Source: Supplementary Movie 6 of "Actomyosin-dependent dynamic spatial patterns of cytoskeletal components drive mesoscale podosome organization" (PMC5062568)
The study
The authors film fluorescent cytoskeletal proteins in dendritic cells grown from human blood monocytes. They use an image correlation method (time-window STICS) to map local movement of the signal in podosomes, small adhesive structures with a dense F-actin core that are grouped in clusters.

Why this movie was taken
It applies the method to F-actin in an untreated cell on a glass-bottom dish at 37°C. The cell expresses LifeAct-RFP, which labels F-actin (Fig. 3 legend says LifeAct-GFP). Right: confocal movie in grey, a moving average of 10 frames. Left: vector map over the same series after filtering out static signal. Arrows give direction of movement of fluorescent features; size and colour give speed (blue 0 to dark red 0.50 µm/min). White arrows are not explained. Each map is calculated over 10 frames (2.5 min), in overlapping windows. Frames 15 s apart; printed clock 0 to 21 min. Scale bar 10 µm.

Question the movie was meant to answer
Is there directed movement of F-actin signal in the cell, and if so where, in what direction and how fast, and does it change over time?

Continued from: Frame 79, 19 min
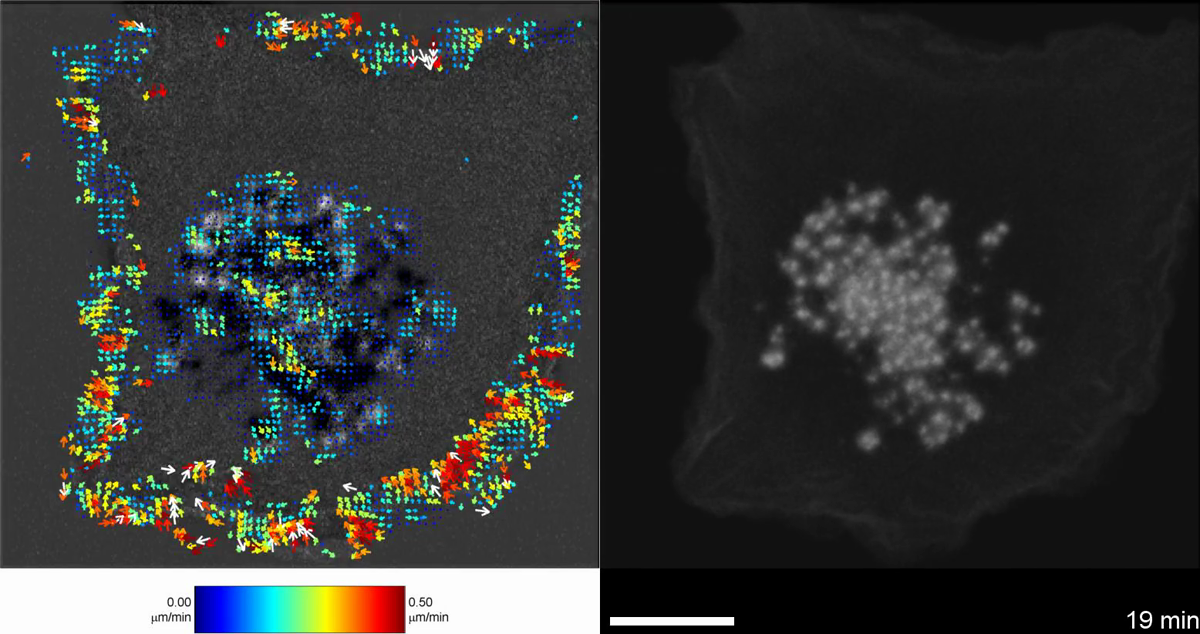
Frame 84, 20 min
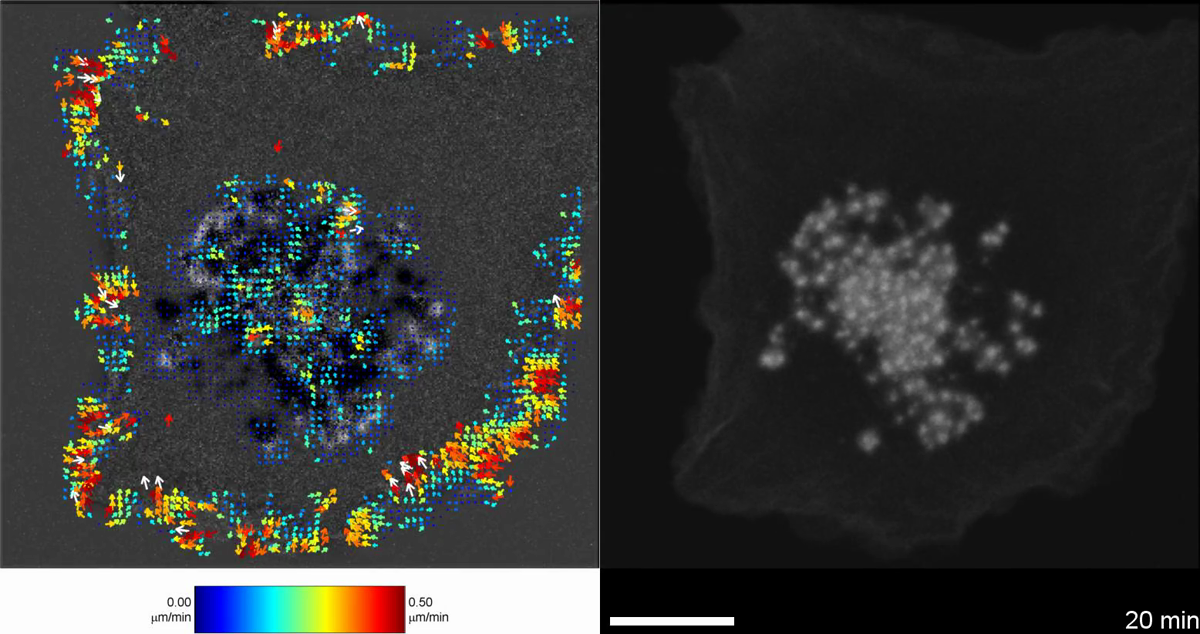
The cell builds inward actin flow up its left margin while the lower edge surges briefly and then slackens. At the upper-left corner, vectors climb stepwise to the top of the scale, mostly pointing inward; lower down, a mid-left patch rebuilds late and the lower-left corner intensifies. On the lower edge, white arrows include a sideways and outward group where a thin lobe pushes out by up to about 1.6 µm, before speeds fall and the patch behind the rim breaks up. Local protrusion explains these outward vectors better than retrograde flow. The lower-right margin keeps its inward flow, with a second patch now fast partway up the right edge. These staggered bursts again favour local control.

In the podosome cluster, the aligned patch in the lower core field fades, so it lasted only minutes. A small group at the upper-right border gains fast, mainly outward-pointing vectors late while it loses about a fifth of its F-actin, so disassembly is the simpler explanation than a pull. On the right flank, a podosome brightens where the outlying one was lost early on, so the cluster also rebuilds. Other cores hold their places. The end maps share half their frames.

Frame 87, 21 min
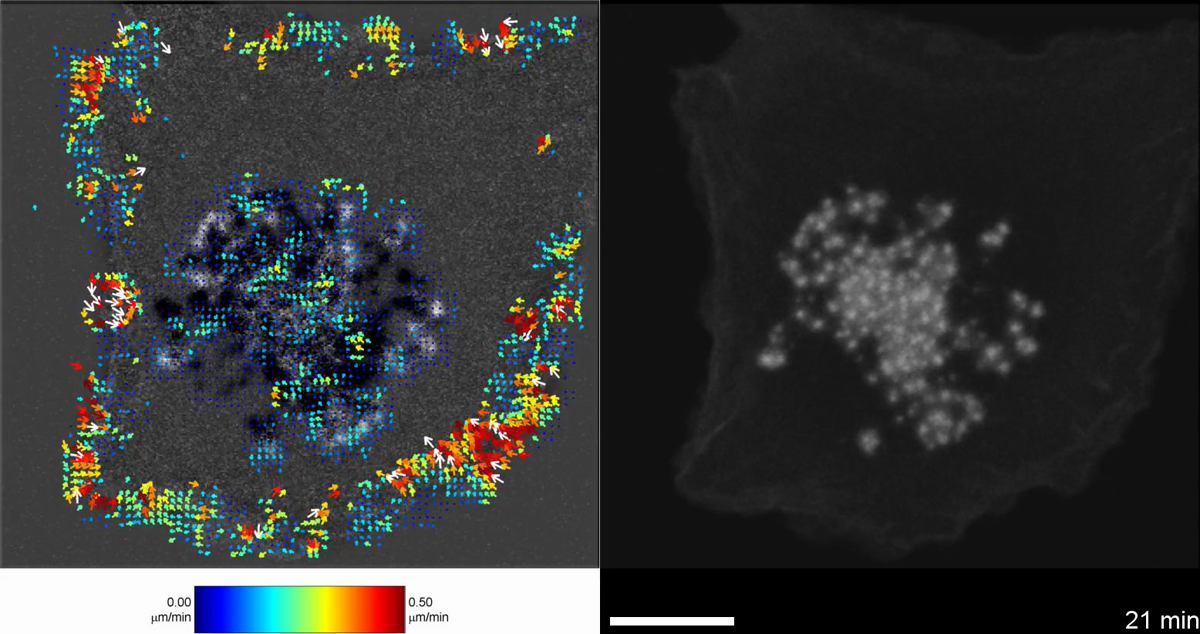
The cell again narrows its fastest actin flow, now to the mid-left and lower-right margins. The mid-left patch gains white arrows step by step, pointing inward and along the edge, while the lower-right band thickens into a dense inward-moving zone. The upper-left corner peaks early and then eases. The lower edge drops mostly to intermediate speed, with a few fast outward vectors at its rim. This staggered timing fits local retrograde flow or ruffling; over these 45 s the outline hardly changes.

The podosome cluster calms. The upper-right border group slows almost at once yet keeps losing F-actin, and the re-forming podosome on the right flank keeps brightening, so turnover continues without fast vectors. A small lower-right interior patch rises and eases beside cores that are fading. Most cores keep their positions.

Over 21 min, margin movement recurs mainly inward near 0.5 µm/min, most persistently at the lower right, while thin lobes protrude and withdraw by 1–2 µm. Cluster movement is slower and locally directed, and podosomes are lost in some places and assembled in others. Direct evidence for polymerization or myosin pull as the driver is lacking. The end maps share about seven of ten frames.

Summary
This dendritic cell runs two actin systems: a podosome cluster that turns over and rearranges, and a thin margin with recurrent, mostly inward actin movement. From other work, branched actin with Arp2/3 fills the core and myosin IIA crosslinks filaments between podosomes (PMC6858452); neither driver is tested in this cell. Marginal flow rises and falls in staggered patches. It is strong at the top in the first 4 min, strengthens along the lower edge around 6 min, eases on most sides by 10 min, touches several sides near 15 min and concentrates at the mid-left and lower right by 21 min. Meanwhile thin lobes protrude and withdraw by 1–2 µm. Cluster movement is slower, with brief local patches such as the aligned streak at 4 min, and is calm by 21 min.

The cluster is remodelled mainly in place. Most cores shift by less than 0.1 µm/min, but a right-flank podosome vanishes by 3 min and its site is reoccupied by 21 min, lower-left podosomes are lost by 10 min, the group below shrinks to one core by 11 min, and a gap opens in the lower-right interior from about 14 min. A lower lobe and an upper-left crescent gain podosomes. The diffuse LifeAct signal falls by about 30%, so bleaching prevents a firm statement about total cluster F-actin.

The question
The movie answers this partly. Directed F-actin signal movement is clear at the margin: the lower right shows mainly inward movement in every interval, with many vectors near 0.5 µm/min and white arrows possibly faster. Followed directly, clear actin bands behind the top, right and lower edges travel inward at about 0.3–0.4 µm/min at their clearest. Outward vectors occur where the rim protrudes. Within the cluster, most movement is slow to intermediate, and neighbours share a direction only locally and briefly. Both regions change over minutes. Several fast cluster patches sit on podosomes that are fading, so they probably report uneven gain and loss of actin rather than transport; image correlation responds to both (PMC11987581). The maps give no regional averages or error estimates, and isolated vectors outside the cell show that some matches are false.

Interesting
First, the lower-right margin flows inward at most times, yet its mean outline ends within about 0.1 µm of where it began, after lobes advance and retreat by up to 2 µm. Steady retraction at these speeds would move it by several micrometres, so retrograde flow or repeated ruffling balanced by protrusion is more likely (fairly confident). Membrane labelling with side-view imaging, plus Arp2/3 or myosin inhibition, could separate them.

Second, podosomes come to curve around sparse centres, at the upper border by 4 min and in the lower lobe by 21 min. The upper centre forms by loss of cores beneath an existing arc; the lower one combines inner loss with assembly at the outer border (moderate confidence). Tracking cores with vinculin, and checking focus, would test it.

Third, the cluster is calmer at 21 min than at 4 min, although marginal flow remains fast. The two networks may be regulated separately, but bleaching could also weaken the cluster signal (low confidence, one cell). In the study's companion movie, a blebbistatin-treated cell shows slower vectors than its control, and elsewhere podosome actin oscillates over about 5–8 min and depends on polymerization and myosin (PMC10202956). Correlating regional speeds across cells, with local control of contractility, would test this.

